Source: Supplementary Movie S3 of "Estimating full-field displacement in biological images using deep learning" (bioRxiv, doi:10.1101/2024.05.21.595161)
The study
The authors develop a neural network (DEFORM-Net), trained on simulated displacements, that estimates local movement at every point between two microscopy frames. They test it on videos of mouse cardiomyocytes and Drosophila pupae.

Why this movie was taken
It is the vector display accompanying the analysis of larval epithelial cells (LECs) in a Drosophila pupa. The confocal recording comes from an earlier study; the paper counts two cells in view. Posterior-compartment LECs overexpress GMA-GFP, an F-actin marker (hh.Gal4>UAS.gma-GFP), shown in grey. Red arrows are the network's estimated displacement between consecutive frames: direction shows where material moves, size shows how far; dots mark little or no estimated displacement. For this analysis the network was trained without Drosophila images. Single panel; recorded at 10 s per frame; 86 frames; no clock, scale bar or arrow scale shown. In LEC footage, a fold in the pupal cuticle can dim the signal locally.

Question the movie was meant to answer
How does the F-actin network move within these cells over time, where and in which directions, and do the arrows agree with the visible motion?

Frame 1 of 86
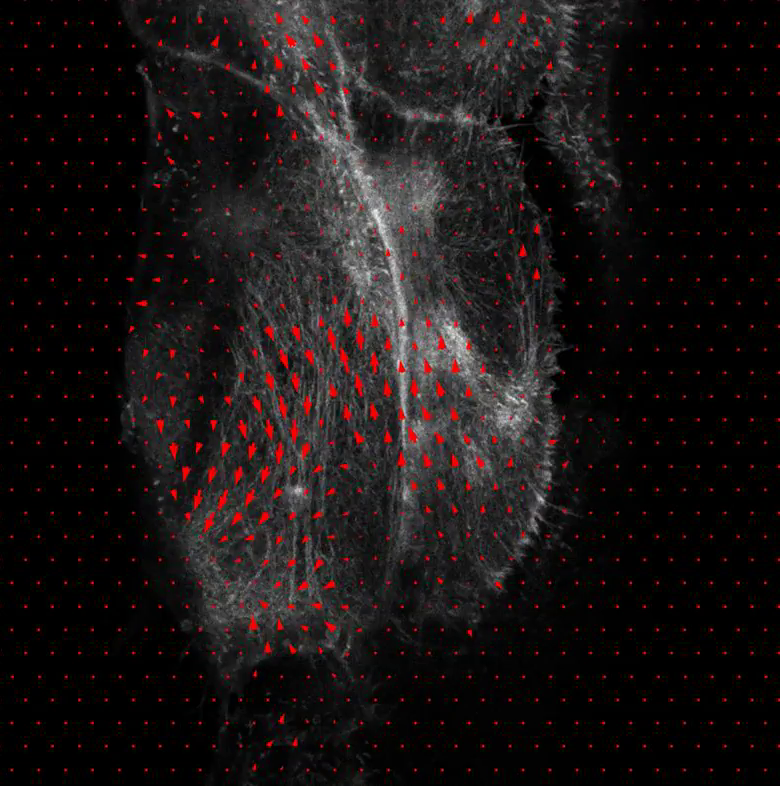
Larval epithelial cells (LECs) are large polyploid cells that cover the abdomen of the Drosophila pupa. In earlier work they migrate behind a crescent-shaped lamellipodium, then constrict apically and delaminate as histoblasts replace them; their apical actin network contracts in pulses, and myosin II and Rho kinase gather in its foci [PMC7132776]. GMA-GFP binds F-actin through moesin's actin-binding domain, so it reports filament density and arrangement but not myosin or force. The movie asks how this network moves every 10 s, and whether the computed arrows capture it.

At the start the cells hold a highly organised network: long, roughly parallel bundles run lengthwise through a finer mesh, and denser actin patches lie beside them. The bright lengthwise cable is probably the actin-rich border between the two cells. A spiky actin fringe lines the neighbour's outer margin. The dark area beyond is probably not empty, because hh.Gal4 labels only posterior-compartment cells; this fringe is probably a lamellipodium-like protrusion over unlabelled cells.

The network is already estimated to be moving unevenly. Beside the cable and across it, actin moves toward the end where the branching bands cross, while farther out on the bundled side it moves the opposite way and meets weaker, opposed motion near that cell's far end. This suggests shear plus local convergence, perhaps a contraction in progress. One still frame cannot confirm the arrows; later frames must.

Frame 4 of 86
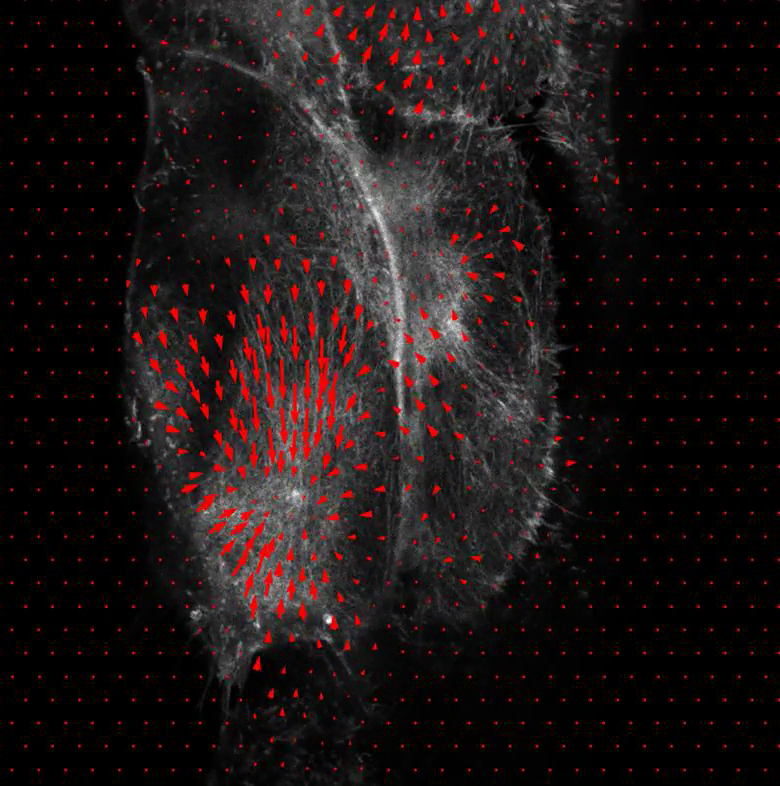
The cell on the bundled side has gone into an actomyosin-like contraction: its F-actin network is drawn lengthwise and from the flanks into one focus near its far end. Within 30 s the opposed flow along the cable gives way to motion toward this focus, and actin that had been moving out toward the lower margin turns back inward. The arrows fit the image, because GMA-GFP signal builds into a dense mesh at the sink, blurring the bundles there, while the small bright actin spot barely moves. The far margin is already pulled inward by roughly 1.5 µm while the rest of the outline hardly shifts, so this is mainly flow within the cortex that loads the cell's end, not migration of the whole cell. The shear I noted at the start was transient.

The neighbour across the cable behaves separately: its outer actin patch fades into fibres while actin gathers in the patch nearer the cable.

Myosin II probably powers both, since myosin and Rho kinase colocalise with actin foci in LECs [PMC7132776], although local filament assembly could add to the brightening; GMA-GFP cannot separate the two.

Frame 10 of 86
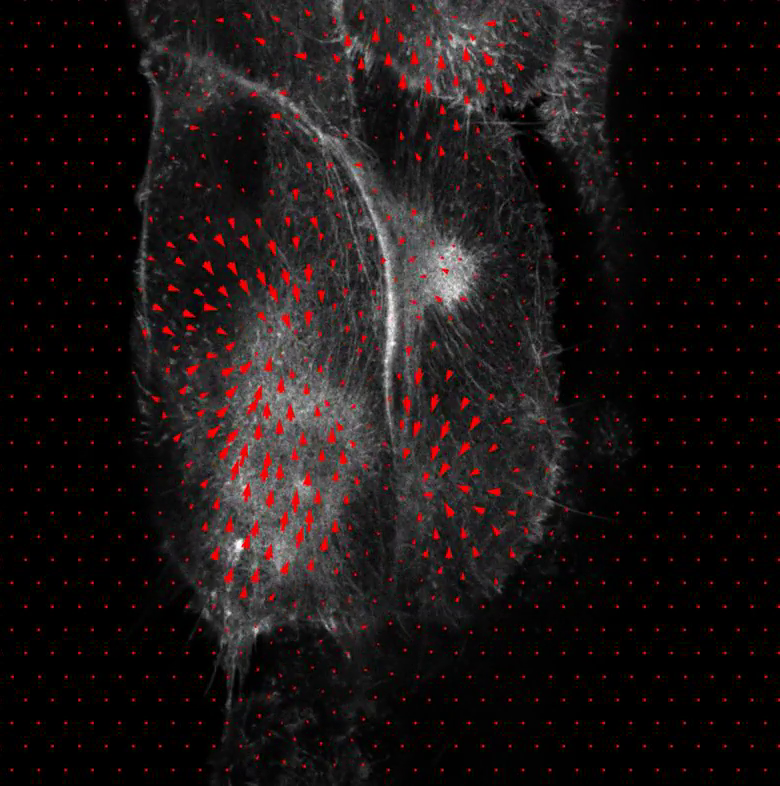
The bundled-side cell's contraction is travelling along the cell rather than staying at one focus. The sink where actin flows meet shifts from near the far end to mid-cell within a minute. Inflow ahead weakens after frame 5, while actin behind keeps streaming forward. The dense mesh extends ahead against the incoming flow, so transport alone cannot explain it; new contractile activation and actin assembly, probably driven by Rho, fit better. The cortex is also pulling on its borders: the far margin has been drawn in by about 4 µm since the start, stretching spiky, probably retraction, fibres at the outer corner, and the outer margin and lower cable shift inward by 1-2 µm.

The neighbour compacts its cable-side patch into a bright focus with radiating fibres. Flow around it nearly stops, suggesting that this contraction has run its course. By frame 10, actin starts converging in that cell's lower half, where the mesh is still faint. GMA-GFP there has begun to rise slightly by then, so assembly and pulling probably start together in what looks like a second pulse.

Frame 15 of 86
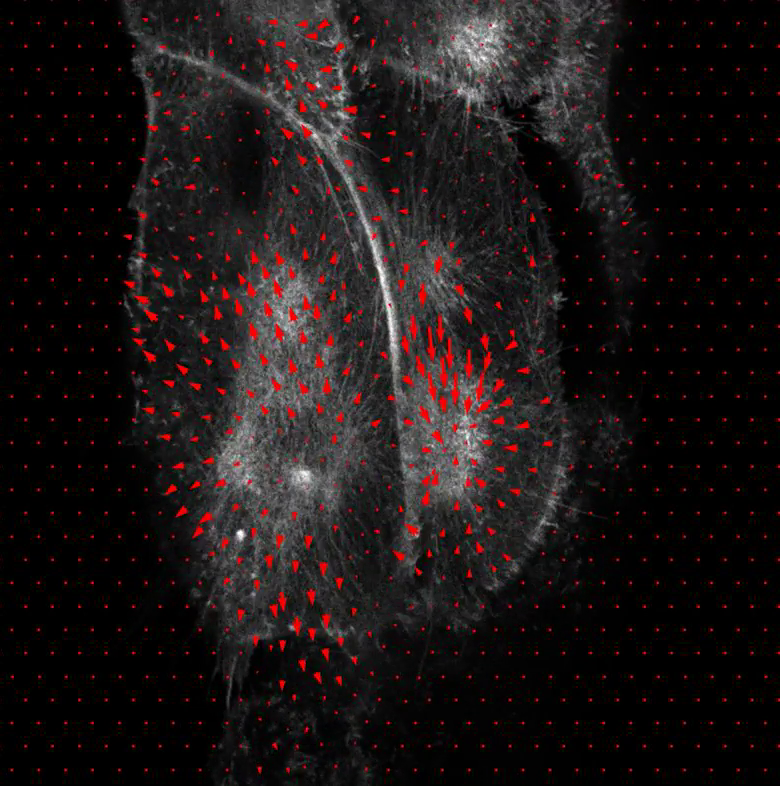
The bundled-side cell's contraction carries on into its upper half and weakens there, while the cortex behind it relaxes. The zone where actin converges keeps advancing through frames 11-15, from just above mid-cell into the upper half, but inflow ahead of it fades by frame 13 and the convergence falls by more than half. Behind it the flow diverges: from frame 13 actin spreads forward and toward the lower edge, the mesh thins between separating patches, and the outer and far margins ease outward. Forward motion is therefore partly a dying contractile front; elastic recoil of the loosening network could add to it. Probably myosin activity has dropped and crosslinked actin is turning over. A compact actin spot persists within the thinning mesh; its identity is unclear.

The neighbour's second pulse, suspected at frame 10, is now confirmed: actin streams into its lower half as a dense, fibrous focus builds there. Its earlier focus disperses mainly from frame 13, as the fastest flow runs from near it toward the new one; disassembly and pulling could both contribute. The lower cable bows toward this cell, as expected if one side slackens while the other pulls, suggesting mechanical coupling across the border.

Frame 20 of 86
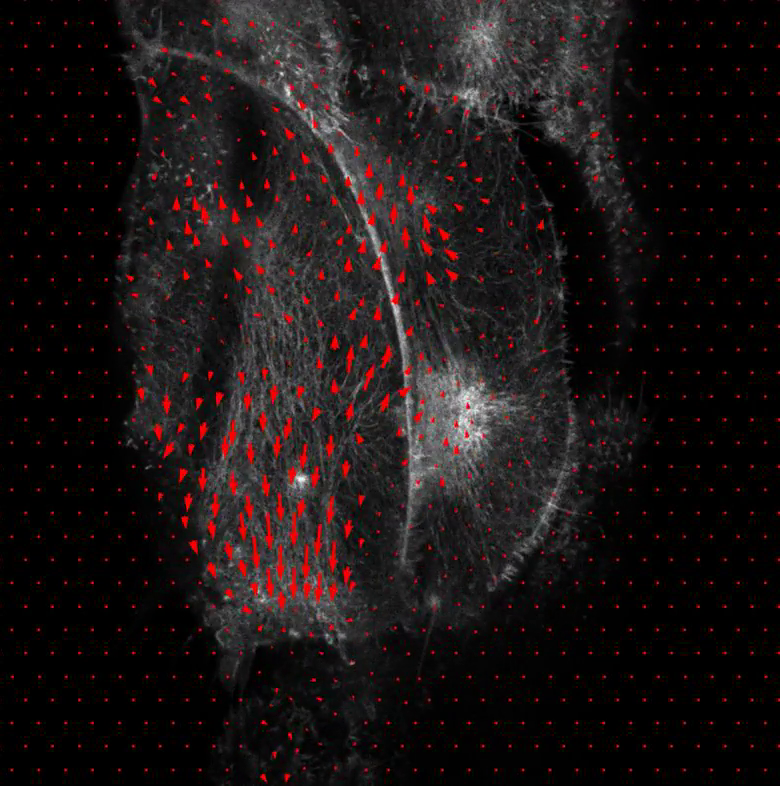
The bundled-side cell starts a new contraction at its far end while the rest of its cortex loosens. Its mid-cell mesh unravels into long parallel bundles by frame 18, as forward and backward flows stretch the network; the first contraction now leaves only weak convergence in the upper half. Near the far margin, easing outward gives way to true convergence around frame 17. Backward flow then accelerates to several µm per minute through frames 19-20 and stops sharply near the margin, where actin begins to thicken. Recoil should fade, so fresh myosin pulling fits better. The compact actin spot drifts backward by less than 1 µm as faster actin passes it, so it is probably tethered or at another depth. The displacement map slows at the spot itself; the arrows around it report the faster network.

The darker strip beside the bundles could be a cuticle fold rather than actin loss.

The neighbour's second pulse peaks: its focus tightens into an aster with radiating fibres while inflow fades. The cable bows further toward it and nearby fibres across the border lean that way, supporting mechanical coupling. By frame 20, actin in its upper half streams away, toward the upper cable, possibly starting a third pulse.

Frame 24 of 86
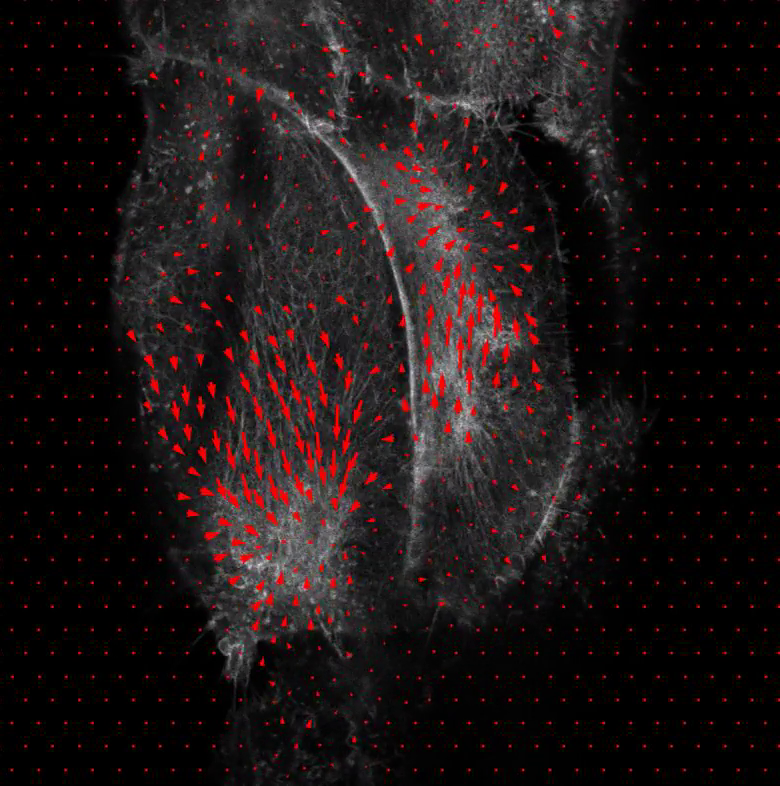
The bundled-side cell is now clearly in a new contraction, confirming the suspicion at frame 20. Its actin first piles up at the far margin, then the dense mesh extends inward while bundles still stream toward it. By frame 24 actin also enters from the flanks and far margin, making a true sink. This resembles the first pulse: contraction starts at the far end and advances against the flow, probably through local Rho and myosin activation, about three and a half minutes later. The compact spot moves backward too, by about 1 µm, roughly a third as far as the network around it, then fades; a partial tether or a different depth would explain the lag.

The neighbour's third pulse is also confirmed. A mesh forms beside the upper cable from frame 21, and the lower aster loosens as its actin is drawn toward it, probably by combined disassembly and pulling. The upper cable shifts about 2 µm toward this new focus, consistent with coupling. Yet both cells now contract together, so their earlier alternation was not strict; each probably has its own rhythm.

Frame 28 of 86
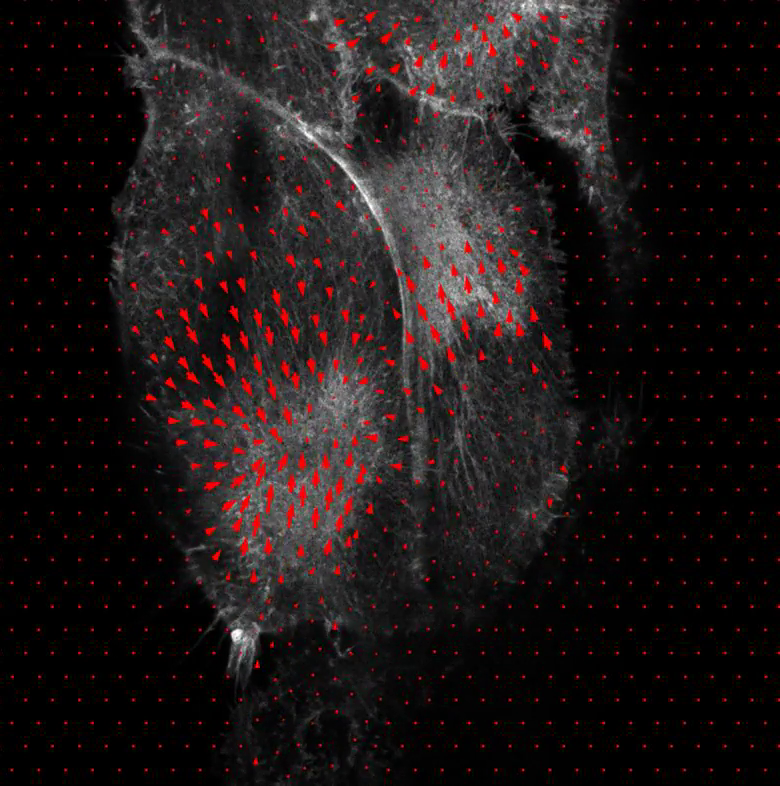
The bundled-side cell repeats its first pulse: the contraction leaves the far end and travels to mid-cell. Actin that had piled up at the far margin now streams forward, while actin ahead still flows back but slows, so the sink moves inward and the mesh behind thins. By frame 26 a denser patch also appears beside the lower cable, ahead of the main mass, and grows into the leading focus. Transport alone would not easily place it there, so local assembly with myosin recruitment, probably Rho-driven, is likely. Rear actin may be pulled forward, recoiling, or both.

The neighbour's third pulse consolidates beside the upper cable. Flow at its upper end fades first; the outer patch is then drawn into one broad mesh, while the lower aster is reduced to long trailing fibres, consistent with tension plus disassembly. The lower cable dims and looks frayed, perhaps through remodelling or a focus change.

Beyond the upper border, actin begins moving away from these cells at frame 27, perhaps a separate contraction centred near or outside the field.

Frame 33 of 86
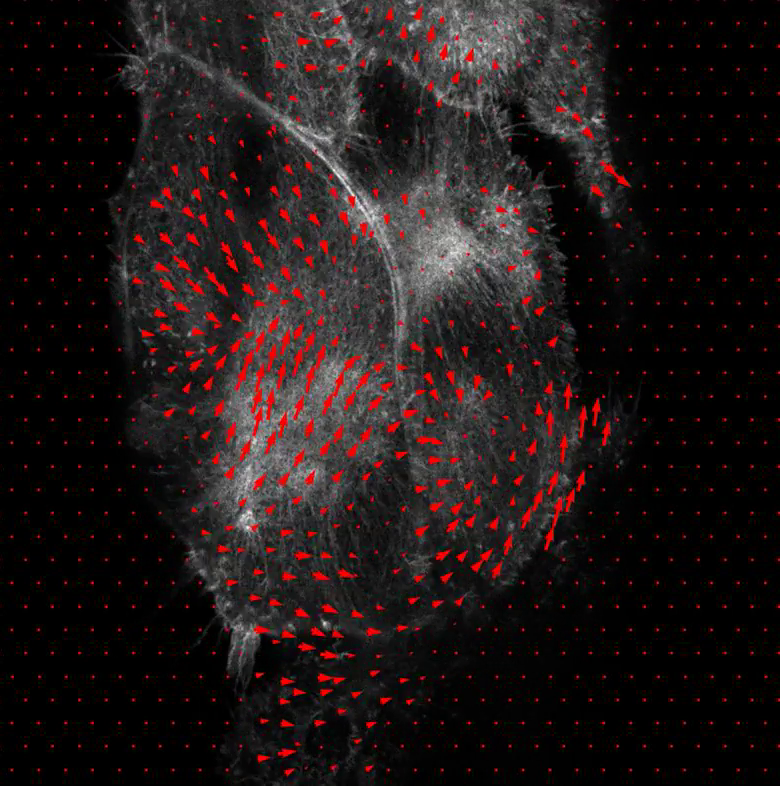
The bundled-side cell's second contraction keeps travelling: the line where its flows meet moves from mid-cell toward the upper half. Actin behind streams forward together, while actin ahead still flows back into a mesh that thickens in front from frame 31. Advance against that inflow again suggests new assembly and myosin recruitment, probably Rho-driven. Behind it the cortex thins into lengthwise fibres, and a compact spot is visible again.

The neighbour's third pulse contracts into a tight aster as inflow fades by frame 32. Actin then begins converging in its lower half, where the mesh is still faint, probably starting a fourth pulse and suggesting alternation between its two ends. Beyond the upper border, actin gathers into a visible focus, supporting a separate contraction there.

At frame 33, sideways motion appears abruptly across several cells, even below the pair. Cortical flow would build more locally, so this is probably a tissue or pupal movement superimposed on the pulses; that frame's sideways tilt and the neighbour's lower-half convergence need confirmation.

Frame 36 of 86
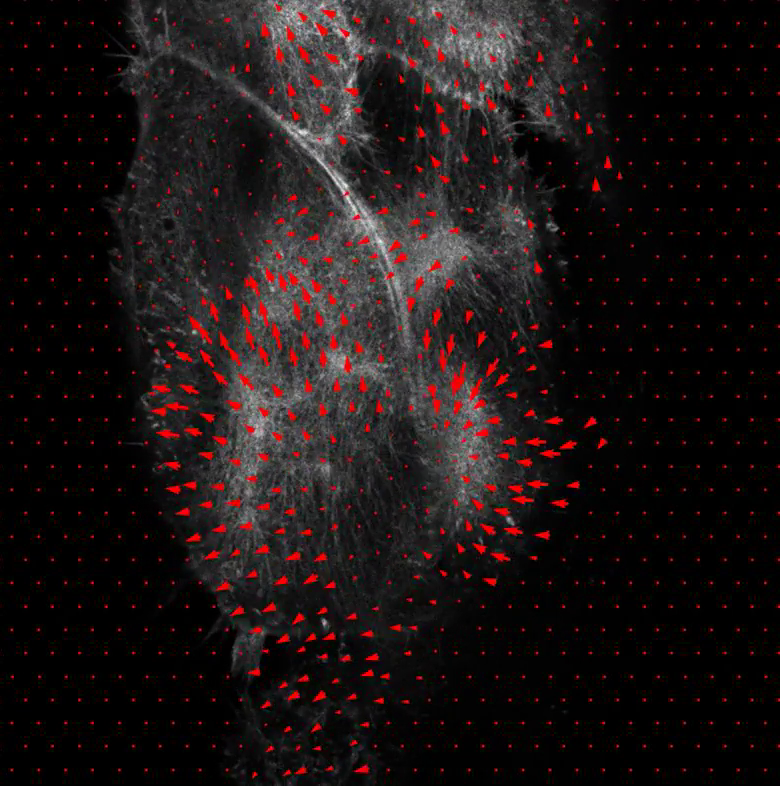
The neighbour's fourth pulse is confirmed. At frames 34-35, as the sideways motion of the tissue below the pair dies away, actin still converges on the cell's lower half from several sides, and a faint mesh condenses into an elongated focus. The third-pulse aster beside the upper cable dims and loosens as actin streams from it toward the new focus, again fitting disassembly plus pulling. Alternation between two foci is typical of migrating LECs [PMC7132776], and here it now looks repeatable.

The bundled-side cell is leaving its second contraction. Inflow ahead of the mesh dies away by frame 36 while forward motion continues, and the mesh breaks into separate patches with long parallel bundles behind. This resembles its first relaxation, probably with falling myosin activity and actin turnover.

At frame 36, sideways motion returns in the opposite direction, even below the pair. This supports the tissue-movement reading of frame 33, so the outward flow at the bundled cell's margin is not purely recoil. The neighbour's outer fringe also vanishes from frame 34, across neighbouring cells alike, so it is probably shaded or out of focus rather than withdrawn.

Beyond the upper border, actin gathers in a second patch next to the earlier focus, suggesting another contraction there.

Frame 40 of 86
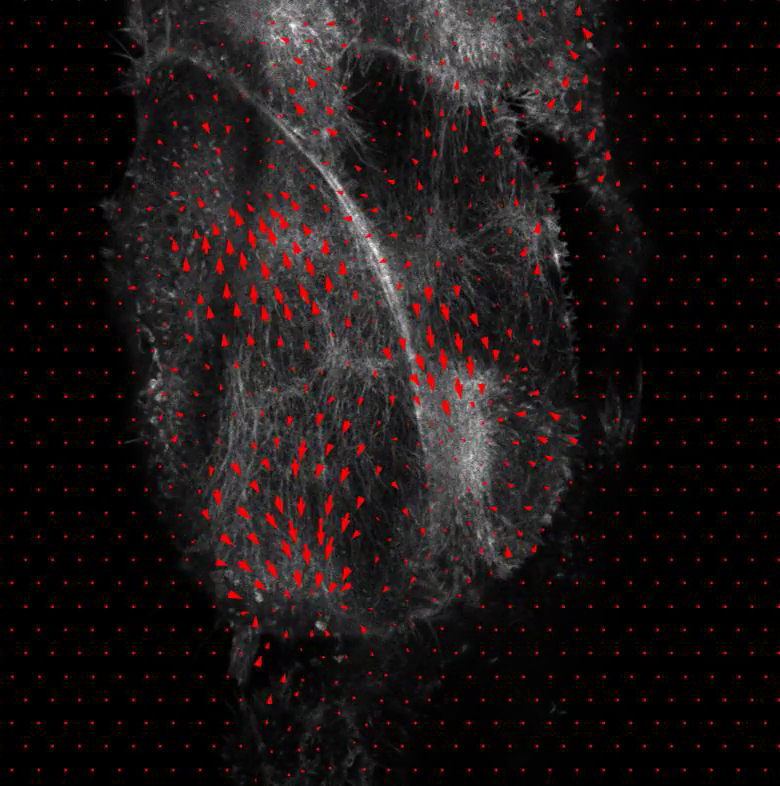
The bundled-side cell passes from relaxation into the start of a probable third contraction at its far end. Its mid-cell mesh unravels into parallel bundles as actin ahead keeps moving forward and actin behind reverses. The backward flow begins weakly by frames 37-38, strengthens and, by frame 40, converges from the flanks, while actin at the far end is only starting to thicken. The previous convergence there began around frame 17, which suggests a cycle of a little over three minutes, probably set by recurring Rho-myosin activation and network turnover; LEC foci recur with a median period of three minutes in earlier work [PMC7132776].

The neighbour's fourth pulse condenses into a dense aster beside the lower cable. Inflow from its outer flank fades by frame 39, while actin from its upper half still streams in, reducing the old aster to loose fibres. The cable shifts slightly toward this focus, again fitting coupling.

The sideways motion below the pair is nearly gone at frame 37, confirming a brief tissue movement. The neighbour's outer fringe becomes clear again afterwards, so its loss was a focus or cuticle-shadow change rather than retraction.

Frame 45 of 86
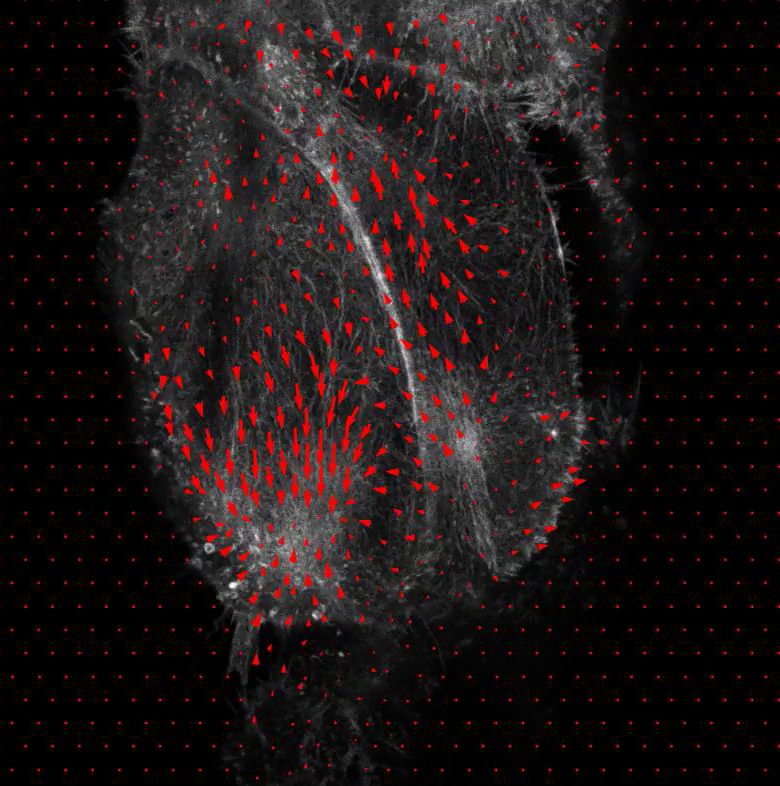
The bundled-side cell is now in its third far-end contraction, confirming the start suspected at frame 40. Backward flow strengthens and reaches farther up the cell at each step, fraying the cross-band at mid-cell and drawing it back, while the older forward motion fades. Dense mesh builds near the far margin and spreads inward. By frames 43-45 actin also enters from the margin, completing a sink much like that at frame 24, about 3.5 minutes earlier. This supports a recurring Rho-myosin cycle. Small actin rings appear along that margin from frame 42, possibly blebs or endocytic vesicles.

The neighbour switches ends again. Inflow to its lower aster stops by frame 42; actin then converges toward the upper cable, accelerating through frame 45 while the aster shrinks to a small core with trailing fibres. Its lower outer margin eases outward, as expected when tension falls. Little mesh has formed at the new site, so a fifth pulse is probably starting. Beyond the upper border, the earlier actin focus loosens, suggesting relaxation there.

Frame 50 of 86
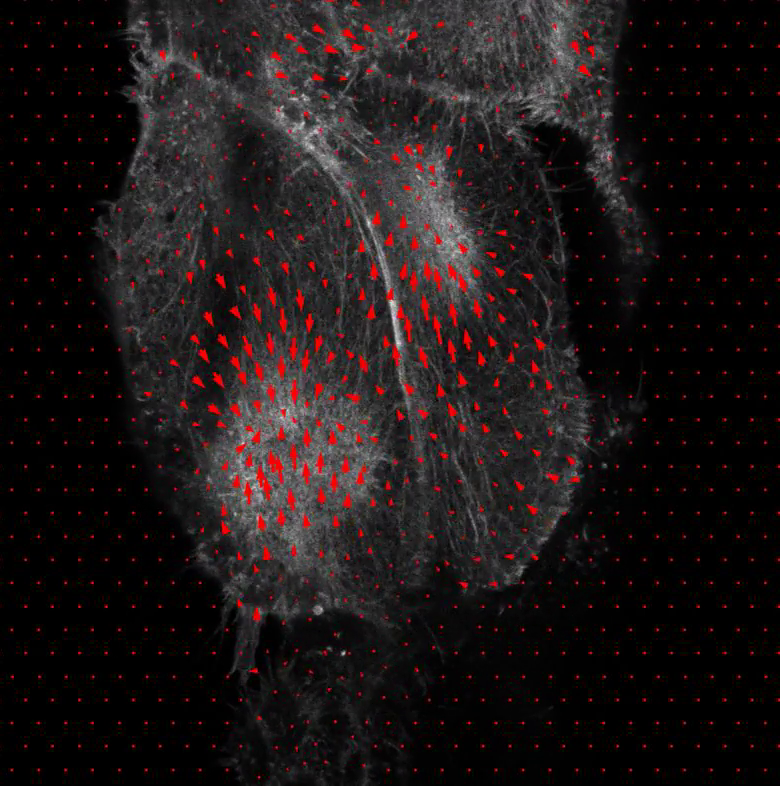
The bundled-side cell's third contraction leaves the far end and travels to mid-cell, as the first two did. Actin behind the sink reverses to stream forward from frame 47, while actin ahead keeps flowing back, more weakly than at frame 45. The dense mesh still advances into that inflow and thins near the far margin, so new assembly and myosin recruitment at its front, probably Rho-driven, remain likely. The far margin is drawn inward again by 2-3 µm as the contraction leaves it. The small marginal rings mostly disappear, so they were short-lived or left focus.

The neighbour's fifth pulse is confirmed. Inflow is fastest around frames 46-48 while GMA-GFP rises in the same place, so filament assembly and convergence run together rather than one clearly leading; dense mesh is plain from frame 48. Flow then fades at the upper end but persists at the edge facing the lower half, where the mesh extends toward incoming actin; this cell's contractions can therefore also spread. The old aster is drawn out into long fibres, fitting disassembly under tension. The cable's upper part shifts slightly toward the new focus, again suggesting coupling, though both cells contract together.

